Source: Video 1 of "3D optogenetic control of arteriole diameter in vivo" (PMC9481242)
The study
The authors express the red-shifted excitatory opsin ReaChR, tagged with mCitrine, in vascular mural cells (smooth muscle cells and pericytes) by crossing PDGFRβ-Cre mice with floxed ReaChR mice. They illuminate cortical vessels through a cranial window in living mice and measure vessel diameter.

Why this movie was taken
It is the basic test of single-photon, full-field stimulation. The view looks down on pial surface vessels of the neocortex. FITC-dextran injected into the blood fills the vessel lumen (bright); vessel walls are not separately stained. Arterioles and venules are both studied but are not labelled in the frames. A single 100 ms pulse from a 594 nm LED is given over the window. The image darkens briefly during the pulse because shutters protect the detectors; this is not a biological change. Single panel, 755 × 755 µm, played at 4× real time; images were usually taken at 3.75 frames per second. No clock is printed.

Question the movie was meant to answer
Does a brief full-field light pulse change the surface vessels and, if so, which ones, when and for how long?

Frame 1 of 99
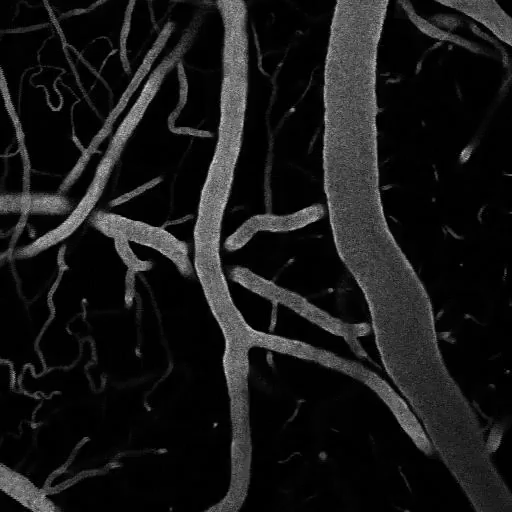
Pial arterioles carry blood across the cortical surface and feed penetrating branches, while venules drain it. Ring-shaped smooth muscle cells wrap the arterioles and hold a resting tone, set by membrane voltage, calcium entry through voltage-gated channels and actomyosin force. Venular mural cells are sparser and less contractile. Here the mural cells should carry ReaChR, a light-gated cation channel; opening it should depolarize them directly, so the pulse asks which walls can turn depolarization into constriction, without a neuronal command.

The FITC-dextran reports only the plasma-filled lumen, so contraction must be read as narrowing. The central vessel, about 36 µm wide, is probably an arteriole: it has a smooth, even calibre, divides cleanly at a fork into narrower daughters, and passes over other vessels that disappear beneath it, as mouse pial arterioles usually do over venules. The slanting vessel beside it, about 20 µm wide, also crosses over a neighbour and is a second candidate. The broad trunk, about 80 µm wide and joined by short tributaries, is probably a venule. Fine, winding capillaries lie between them.

The candidate arterioles are open along their length with no focal constriction, consistent with a resting state before the light, though one frame cannot show whether their tone is stable.

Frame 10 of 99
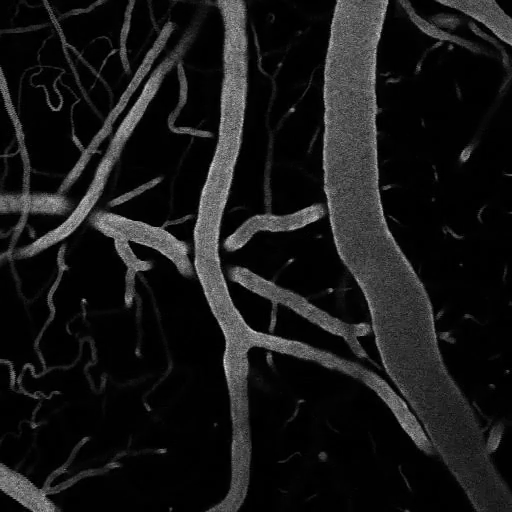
The arterioles are slowly tightening on their own before any light is given. The central candidate slims from about 36.4 to 35.2 µm, and the branch below the fork and the slanting candidate lose about 4 to 6% of their width, while the broad presumed venule stays within 0.2%. No shutter darkening has appeared, so the opsin light is not the cause. Smooth muscle force is therefore probably rising a little above the pressure stretching the wall, as in spontaneous vasomotion, the slow cycling of arteriolar tone that in mouse cortex runs at about 0.04 to 0.13 Hz with little change in venules (PMC12096159).

Each acquired image is shown in two movie frames, so at the usual 3.75 images per second this interval lasts about 1.3 s. That is a small part of a vasomotion cycle. The imaging laser is another possible cause, since two-photon light can excite ReaChR (PMC5067533), and this stretch of baseline cannot tell the two apart.

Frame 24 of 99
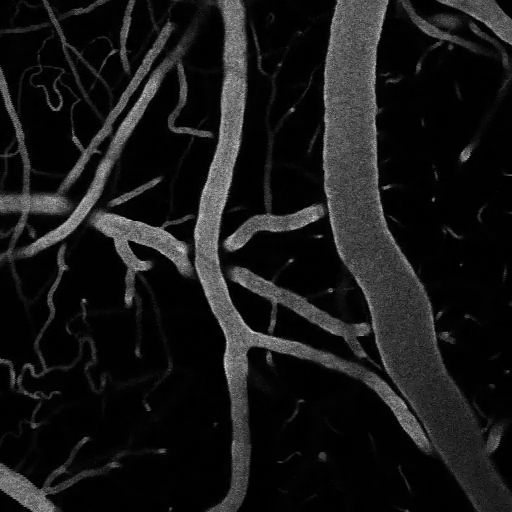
The arterioles keep drifting narrower, still without a light pulse. Over about 1.9 s the central candidate goes from about 35.2 to 34.1 µm, and its continuation, the branch below the fork and the slanting candidate each lose about 3 to 4%, so all of them have slimmed by about 6 to 8% since the movie began. The broad presumed venule does not follow, which argues against a change in dye or a general focus shift. No shutter darkening is evident.

The drift is shared by separate arterioles and is gentle, about 2% per second, which fits the falling phase of a vasomotion cycle. A weak, cumulative ReaChR depolarization from the imaging laser would look similar, so scanning cannot yet be called harmless. The baseline covers only about 3.2 s at 3.75 images per second, less than a full cycle. Any light response must therefore be judged by a clear change in slope, not just by narrowing.

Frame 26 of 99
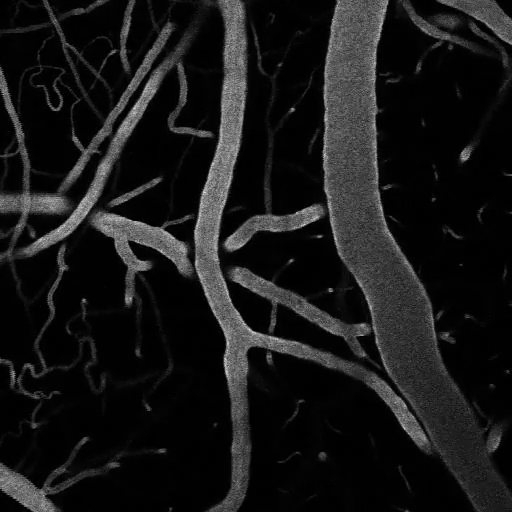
The arterioles pause near the calibre they had drifted to. In this single acquired step, about 0.27 s at 3.75 images per second, the central candidate, its branch below the fork and the slanting candidate change by about 1% or less, which is within the scatter of single images. The broad presumed venule and its tributaries are also unchanged.

These are consecutive images and neither shows the shutter darkening, so the pulse has not yet been given and the mural cells have had nothing to answer. When it comes, ReaChR current should rise within tens of milliseconds, about 20 ms at saturating single-photon light (cited in PMC5067533). Calcium entry, myosin light-chain phosphorylation and cross-bridge cycling take longer, so the lumen should narrow only after a lag.

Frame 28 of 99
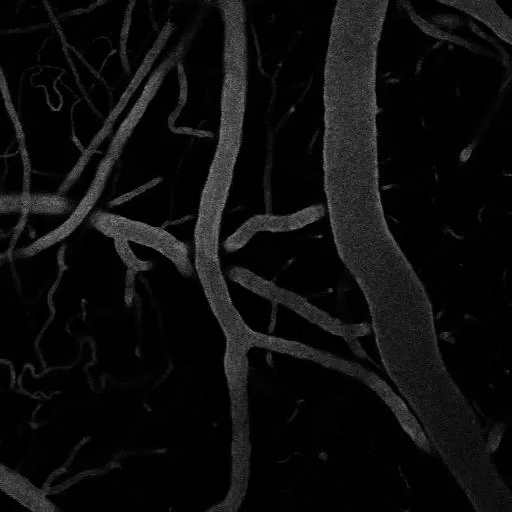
The light pulse has just been given, and the mural cells should now be depolarizing, but no wall has clearly moved. The FITC signal drops to about half in every vessel at once, in uneven horizontal bands, which fits detectors shuttered for part of the scan rather than a loss of plasma dye.

The central candidate arteriole, its fork and branch, and the broad presumed venule keep their outlines to within the scatter of single images and the slow drift. That is what the lag in the muscle predicts. ReaChR current builds over tens of milliseconds and lets in cations, mainly sodium with some calcium; the depolarization should then open voltage-gated calcium channels. Calcium-calmodulin still has to activate myosin light-chain kinase, and the cross-bridges must build enough force to overcome blood pressure. This image, which spans about 0.27 s, sets the start of the response clock and cannot yet separate responsive from unresponsive vessels.

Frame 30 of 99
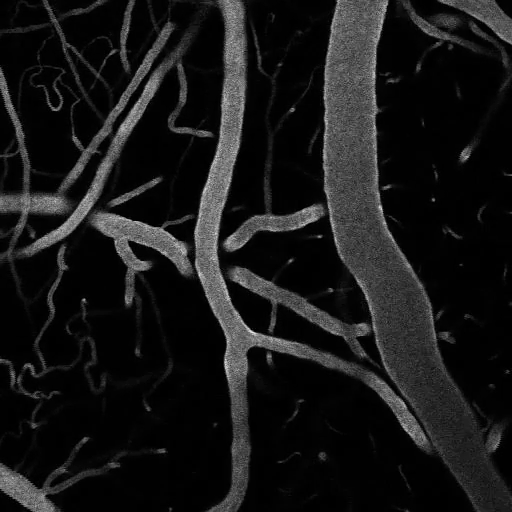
The thinner arterioles are probably starting to tighten. In the first image after the pulse, about 0.27 s later at 3.75 images per second, the branch below the fork has lost about 5% of its width and the slanting candidate about 3%, both more than the 1% scatter between images. The central candidate slims by only about 1 to 2%, which is not a firm response by itself. The broad presumed venule keeps its calibre to within about half a percent. The FITC signal has returned in all vessels together, which supports the shutter explanation for the dimming.

ReaChR current has probably already depolarized the smooth muscle, with calcium entry and myosin phosphorylation now building force. The vessel still has to shorten its muscle cells against blood pressure and the wall's viscous resistance, so the mechanical response lags the light. One step this small could still be drift; a real constriction should deepen over the next second.

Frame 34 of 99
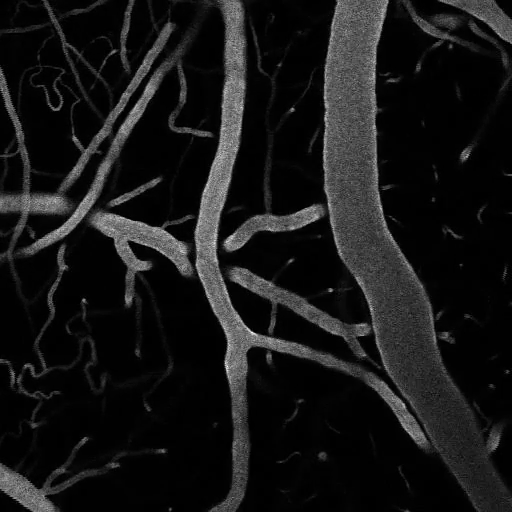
The arterioles are now constricting: the smooth muscle has built enough force to shorten against blood pressure. Over about 0.5 s the central arteriole slims from 33.0 to 31.1 µm, and the branch and the slanting arteriole lose about 9% of their width, several times faster than the slow drift before the light. A fine side branch of the slanting vessel, about 10 µm wide, and a thin arteriole in the corner beyond the venule narrow too. The presumed venule changes by less than half a percent and the tributaries passing beneath the arterioles keep their calibre, so neither tissue movement nor a change in dye signal explains the narrowing well.

The contraction runs along the vessels without a focal pinch and in step between them, as expected if the full-field light depolarized many ReaChR-expressing cells together. Gap-junction coupling could also help even it out. About 0.8 s have passed since the dimming, well after the 100 ms pulse ended, so calcium entry and myosin phosphorylation probably continue to drive force. The selectivity strengthens the arteriole and venule assignments; venular mural cells may also depolarize but generate too little force to show.

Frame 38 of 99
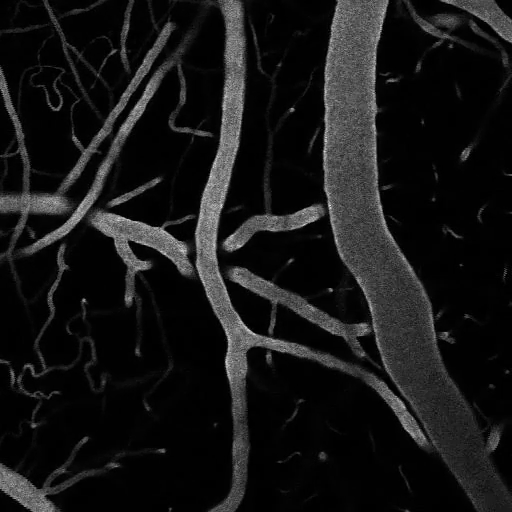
The arteriolar smooth muscle is still shortening about 1.3 s after the dimming. The central arteriole reaches about 30.0 µm, and the branch and the slanting arteriole lose another 7% or so, to roughly 80% of their width just before the pulse. All move in the same direction, so the constriction is deepening, but more slowly than in the previous half second. The broad venule and the tributaries beneath the arterioles stay within about 1%, so the response remains selective.

The light acted for only 100 ms. ReaChR current decays with a time constant of about 0.14 to 0.21 s in cultured cells (PMC5067533), so little of it is likely to remain. The continuing contraction is therefore probably carried by slower steps: calcium that has yet to be cleared and myosin that stays phosphorylated. Relaxation needs calcium extrusion and uptake, then myosin phosphatase, and none is visible yet in these arterioles. Resistance rises steeply as radius falls, so this narrowing could reduce flow downstream, although these frames do not measure flow.

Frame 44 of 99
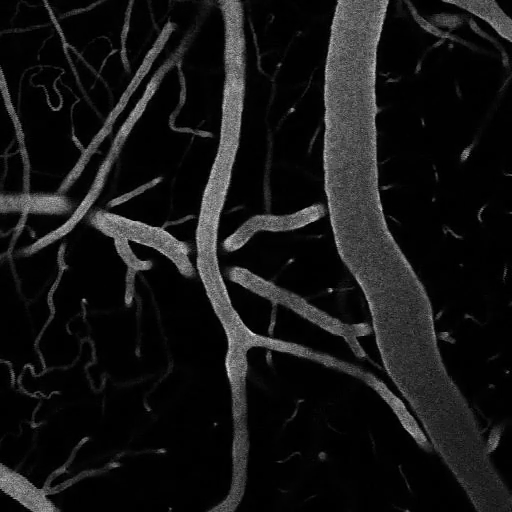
The arterioles tighten a little further and come close to their smallest calibre, about 2.1 s after the dimming. The central arteriole narrows to about 29.0 µm and the branch to about 15 µm, leaving the dark gap beside the venule a little clearer; the slanting arteriole reaches about 14 µm, though its lower stretch had already stopped narrowing. The smooth muscle is therefore nearing a balance in which its force again matches the pressure stretching the wall, at a smaller radius. By the fourth-power law, the central arteriole's loss of about 15% of its width would roughly halve its local conductance, although flow is not measured here.

The three main arterioles are not yet widening overall. Probably calcium is already falling while myosin remains phosphorylated and attached cross-bridges hold tension. The broad venule and crossing tributaries change by less than 3%, so the response remains arteriolar seconds after the pulse.

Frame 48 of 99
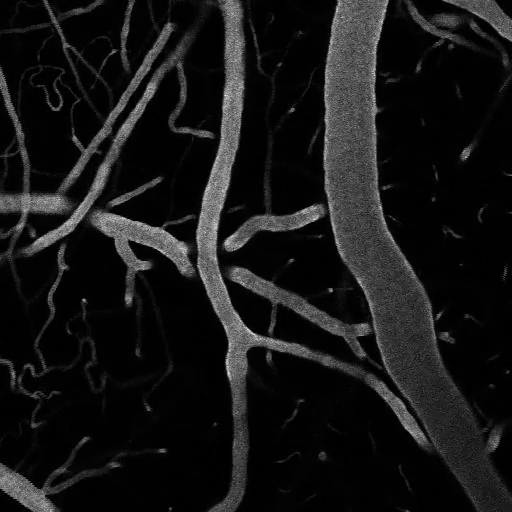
The slanting arteriole has begun to relax while the central arteriole still holds its constriction, about 2.7 s after the dimming. Over this half second the middle and lower stretches of the slanting vessel widen by about 10%, its upper stretch stays tight, and its fine side branch reopens with it. The central arteriole stays near 29 µm and the branch below the fork near 15 µm. The short stretch just below the fork stays wider than the lumen beyond it; it had constricted too, but less.

The muscle of the slanting vessel is therefore probably the first of the main arterioles in which calcium removal and myosin phosphatase outpace the remaining contractile drive, letting blood pressure stretch the wall again. In the central vessel, still-phosphorylated myosin and slowly detaching cross-bridges probably keep tension in balance with pressure; the FITC signal cannot separate these from continued calcium entry. The broad venule stays within 2% of its starting width.

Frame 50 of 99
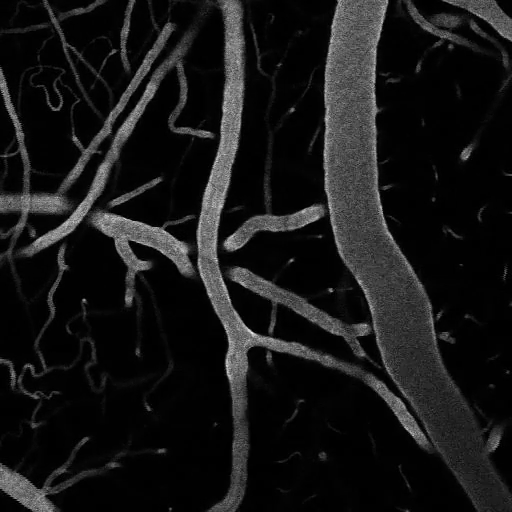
Relaxation is spreading to the thinner arterioles, about 2.9 s after the dimming. In this single step of about 0.27 s the slanting arteriole widens by another 6%, from about 15.2 to 16.2 µm, and the continuation below the fork, the bulge above it and the branch each gain about 3 to 4%. The central arteriole above the fork does not move, still near 29 µm, and the broad venule and tributaries are unchanged.

The constriction therefore has no shared plateau. The widest arteriole holds its tension while narrower ones are already letting go, although all received the same 100 ms of light. Slowly dephosphorylating myosin and slowly cycling cross-bridges probably sustain the force in the central trunk. In the narrower walls calcium removal and myosin phosphatase may be further ahead, or there may be less stored contractile drive to clear.

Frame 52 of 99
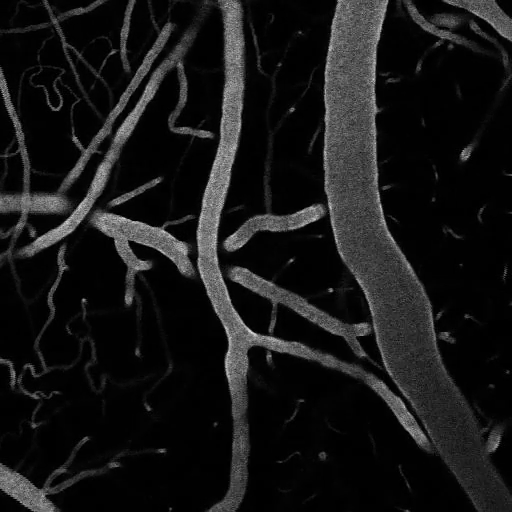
The slanting arteriole has nearly finished reopening while the central trunk has not started, about 3.2 s after the dimming. The slanting vessel widens by about 8% in one step of about 0.27 s and is back to about 96% of its width just before the pulse. The continuation below the fork and the near part of the branch gain 5% or more, while the far part of the branch, beside the venule, lags and its dark gap persists. The central arteriole above the fork stays near 29 µm. The venule and crossing tributaries keep their calibre.

Blood pressure is thus stretching the narrower walls open as their cross-bridges let go, while the trunk's muscle still matches the pressure on it. Because pressure and light are shared, the difference probably lies in the wall itself: opsin level, muscle thickness, or how fast calcium is cleared. The stable width of the central arteriole does not show that its calcium is still high, since tension can outlast the calcium signal.

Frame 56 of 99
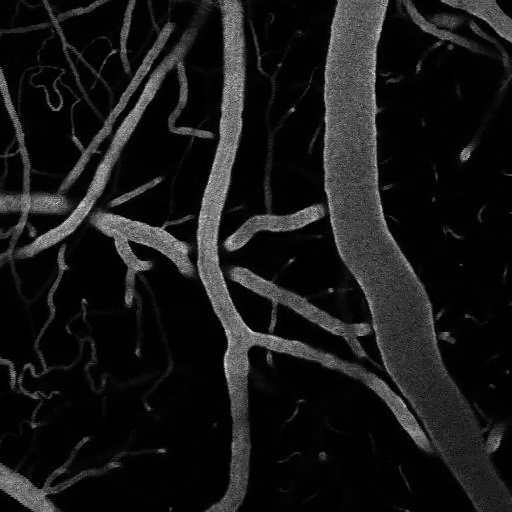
All the arterioles are now relaxing, about 3.7 s after the dimming. The central arteriole above the fork finally begins to widen, from about 29.0 to 30.4 µm in half a second, though not yet where it crosses over the venous tributaries. The branch reopens fastest, by about 14%, and its part nearest the fork is almost back to the width it had before the light. The slanting arteriole fills out further and now slightly exceeds that width, as does the continuation below the fork. The venous segments keep their calibre, so neither dye signal nor focus explains the change.

The reopening is staggered, with the thinner vessels leading and the trunk last. Calcium removal and myosin phosphatase have probably now overtaken the kinase in nearly every segment, and blood pressure stretches each wall as its cross-bridges detach. Differences in ReaChR expression, light dose or wall thickness could explain the spread in timing.

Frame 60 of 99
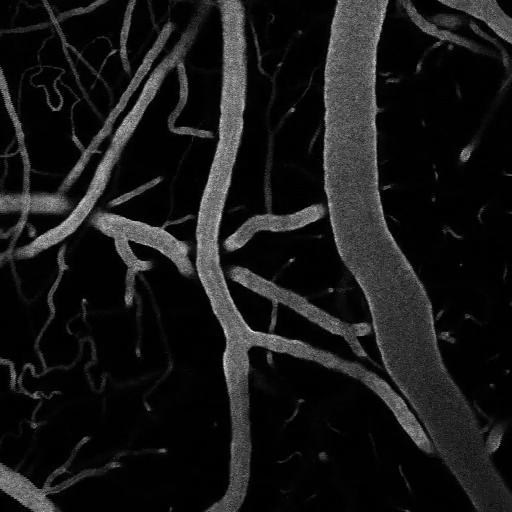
The central arteriole is reopening quickly, about 4.3 s after the dimming. Above the fork it widens by about 9% in half a second, to about 33 µm, nearly its width just before the pulse. The branch beside the venule also widens, to about 21 µm, and the slanting arteriole and the continuation below the fork go on past their pre-pulse width by about 10%. Because the broad venule and crossing tributaries keep their calibre, brighter plasma dye or a whole-field focus shift is an unlikely cause.

Force is therefore falling fast once relaxation starts. Calcium has probably been pumped out or back into stores, and myosin phosphatase now outpaces the kinase; as cross-bridges detach, blood pressure stretches the wall open again. The narrower vessels are opening beyond where the light found them, so more than a simple loss of the evoked tension may be acting: the slow tightening seen before the pulse may have reversed, or something may be actively relaxing the muscle.

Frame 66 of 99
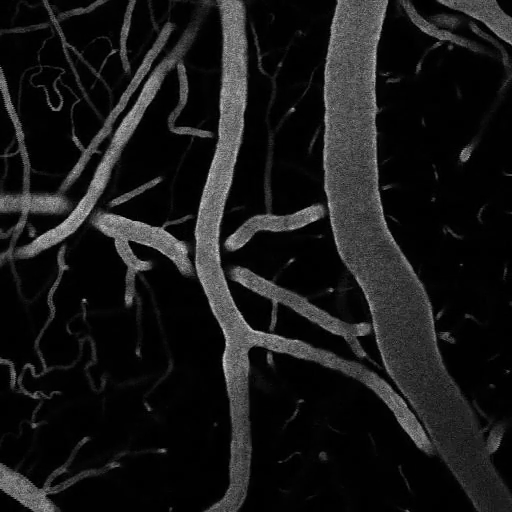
The arterioles have now opened past the calibre they had when the light arrived, about 5.1 s after the dimming. Over 0.8 s the central arteriole widens from about 33 to 36 µm, about 5% above its pre-pulse width, with its two edges moving apart. The branch reaches about 22 µm and the slanting arteriole about 21 µm, some 11 to 15% above theirs. The venule and crossing tributaries hold their width.

The central arteriole took about two seconds to narrow and about two to reopen, so relaxation is delayed but not slow. That fits muscle whose tension is held for a while by phosphorylated myosin and then falls quickly as phosphatase wins and blood pressure loads the widening wall. The extra width may be the rising phase of the vasomotion seen before the pulse. A rebound from briefly reduced flow is also possible, as is relaxation by light itself, since light without any opsin lowers calcium in arteriolar smooth muscle and dilates arterioles (PMC5290324).

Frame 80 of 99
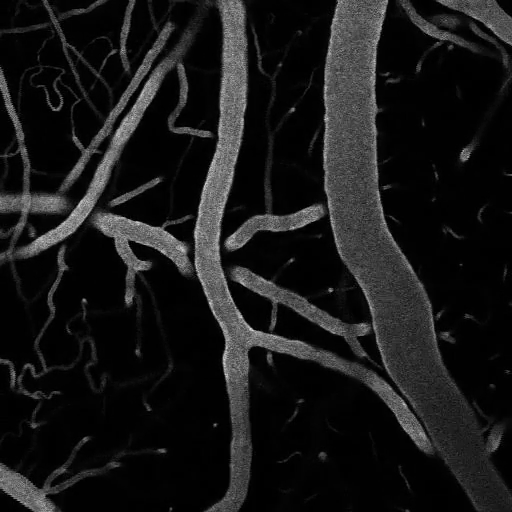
The arterioles have stopped reopening and hold a wide calibre, about 6.9 s after the dimming. Over about 1.9 s the central arteriole gains only another 1 µm, to about 37 µm, while the continuation below the fork is unchanged at about 28 µm and the branch and slanting arteriole lose about 2%. All are about 8 to 13% wider than just before the pulse, and level with or slightly above their width at the start of the movie. The venule stays within about 1%.

Smooth muscle force and blood pressure are therefore balanced at a lower tone than the one the light interrupted. Because the arterioles were slowly narrowing before the pulse, returning to the earlier, wider calibre fits one slow vasomotion cycle with the evoked constriction set into it. A mild dilation after reduced flow, or a direct relaxing effect of the light, could give the same result. No second constriction appears, consistent with a single, self-limited response.

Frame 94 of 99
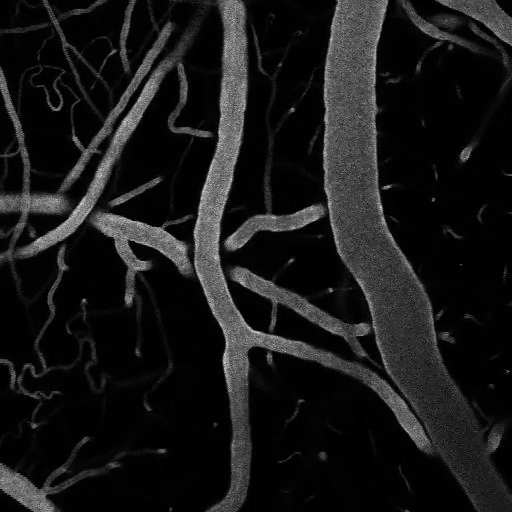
The arterioles are slowly tightening again from their wide state, about 8.8 s after the dimming. Over about 1.9 s the continuation below the fork and the slanting arteriole lose about 4 to 5% of their width, while the central arteriole and the branch slim by only 1 to 2%. All remain wider than just before the pulse. The broad venule and crossing tributaries keep their calibre.

This is a gentle return of tone, at about the pace of the drift before the light and much slower than the light-evoked constriction, so it probably reflects vasomotion or the fading of a mild dilation rather than new ReaChR drive. The overshoot could have been helped by CO2 or adenosine building up while flow was reduced, but nothing here reports either. The arterioles reopened fully under continued scanning, which argues that the LED pulse, rather than the imaging laser, drove the strong constriction.

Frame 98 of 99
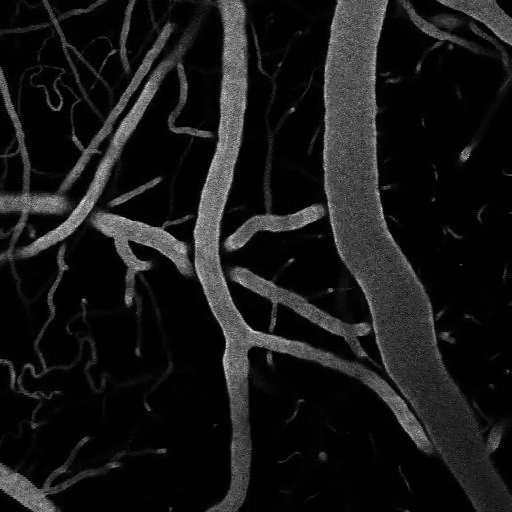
The arterioles end near the calibre with which the movie began, about 9.3 s after the dimming. Over this half second the central and slanting arteriole each slim by about 2%, while the branch and the continuation are steady, so tone is still rising slightly if at all. The central arteriole is about 36 µm wide and the slanting one about 19 µm, both about 5% wider than just before the light, and the venule is within 1% of its starting width.

The movie therefore shows one self-limited response set into a slow drift of tone: arterioles narrowed clearly within about 0.8 s of the light, were smallest at about 2 to 3 s, and reopened between about 2.5 and 5 s, the thinner vessels first, before a mild overshoot. A 100 ms depolarization probably started a calcium and myosin cycle that outlasted it many times over. The venule's nearly unchanged width suggests too little contractile force, although weaker ReaChR expression there is possible. A direct effect of light is an unlikely cause of the constriction, because in mice without opsin light dilates arterioles (PMC5290324), but this one trial cannot exclude every other cause.

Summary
Pial arterioles hold a resting tone in which smooth muscle force balances blood pressure. ReaChR lets light depolarize mural cells directly; calcium entry, myosin phosphorylation and cross-bridge cycling then probably turn that signal into force.

Each acquired image fills two movie frames, so timings take 3.75 images per second and 0.27 s per image. For about 3.7 s before the pulse the arterioles drifted about 6 to 8% narrower, probably as vasomotion, while the venule stayed steady. The pulse (dimming, frame 28) caused no immediate movement. The thinner arterioles began to narrow by about 0.3 s, and all had clearly constricted by 0.8 s, several times faster than the drift. They were smallest at about 2 to 3 s. Compared with just before the pulse, the central arteriole lost about 16% of its width (34 to 28.7 µm), its continuation about 18%, the slanting arteriole about 22% and the branch about 25%.

Reopening was staggered. The slanting arteriole started before 2.7 s, the branch and continuation by about 3 s, and the central trunk only by about 3.7 s. By 5 s all had passed their pre-pulse width. They stayed 5 to 15% above it, close to their width in the first frame, then tightened slightly by the end at 9.3 s. The broad venule changed by less than 2%.

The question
Yes: one 100 ms pulse is followed by constriction of the surface arterioles, including the central vessel, its branch and continuation, the slanting vessel and its fine side branch, and a thin arteriole beyond the venule. The broad venule and the tributaries keep their calibre to within about 2% and 3%. Narrowing is clear by about 0.8 s (frame 34), greatest at about 2 to 3 s (frames 44 to 50), and reversed by about 3.5 to 5 s depending on the vessel (frames 52 to 66). Frames 26, 44 and 66 show the cycle best.

The movie answers which vessels, when and for how long clearly for this field, though vessel types are inferred from shape and response. It answers the cause only partly. The change of slope just after the light implicates the pulse, and light alone dilates arterioles in mice without opsin (PMC5290324), the opposite direction. The paper's own opsin-free mouse, tested with focused two-photon light rather than this LED, shows no constriction at about 200 mW. An opsin-free animal under the same LED is still needed, and vasomotion probably adds a small part of the narrowing.

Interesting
1. The arterioles constrict together but relax in order of size. Half of the narrowing is reached at about 0.8 s in nearly every segment, while half of the recovery comes at about 2.4 to 2.7 s in vessels of 10 to 12 µm, 2.9 to 3.2 s in the slanting arteriole, 3.2 to 3.7 s in the branch and continuation, and about 3.7 to 4.3 s in the central trunk. The branch and slanting vessel also narrow proportionally more than the trunk. Thicker muscle may hold or clear its calcium signal longer, or opsin levels may differ. Fairly sure of the pattern, from one field; image mural cell calcium and mCitrine across many vessel sizes.

2. The arterioles reopen beyond their pre-pulse width. This could be the next phase of vasomotion, a response to briefly reduced flow, or relaxation by light itself. Fairly sure of the overshoot, unsure of its cause; repeat the pulse at different vasomotion phases, with and without opsin.

3. The stretch just below the fork narrows only about 12%, against about 18% in the lumen beyond it, so the step between them sharpens. Muscle may be arranged differently at branch points. Moderate confidence; image mural cell actin and calcium there.

4. The venule's plasma signal is brighter along its wall than in its core, before and during the response. This may be a layer poor in red cells, with red cells excluding dye and absorbing light in the core. Fairly sure of the pattern, less of its cause; label red cells and use line scans to test whether the layer and flow change during arteriolar constriction.

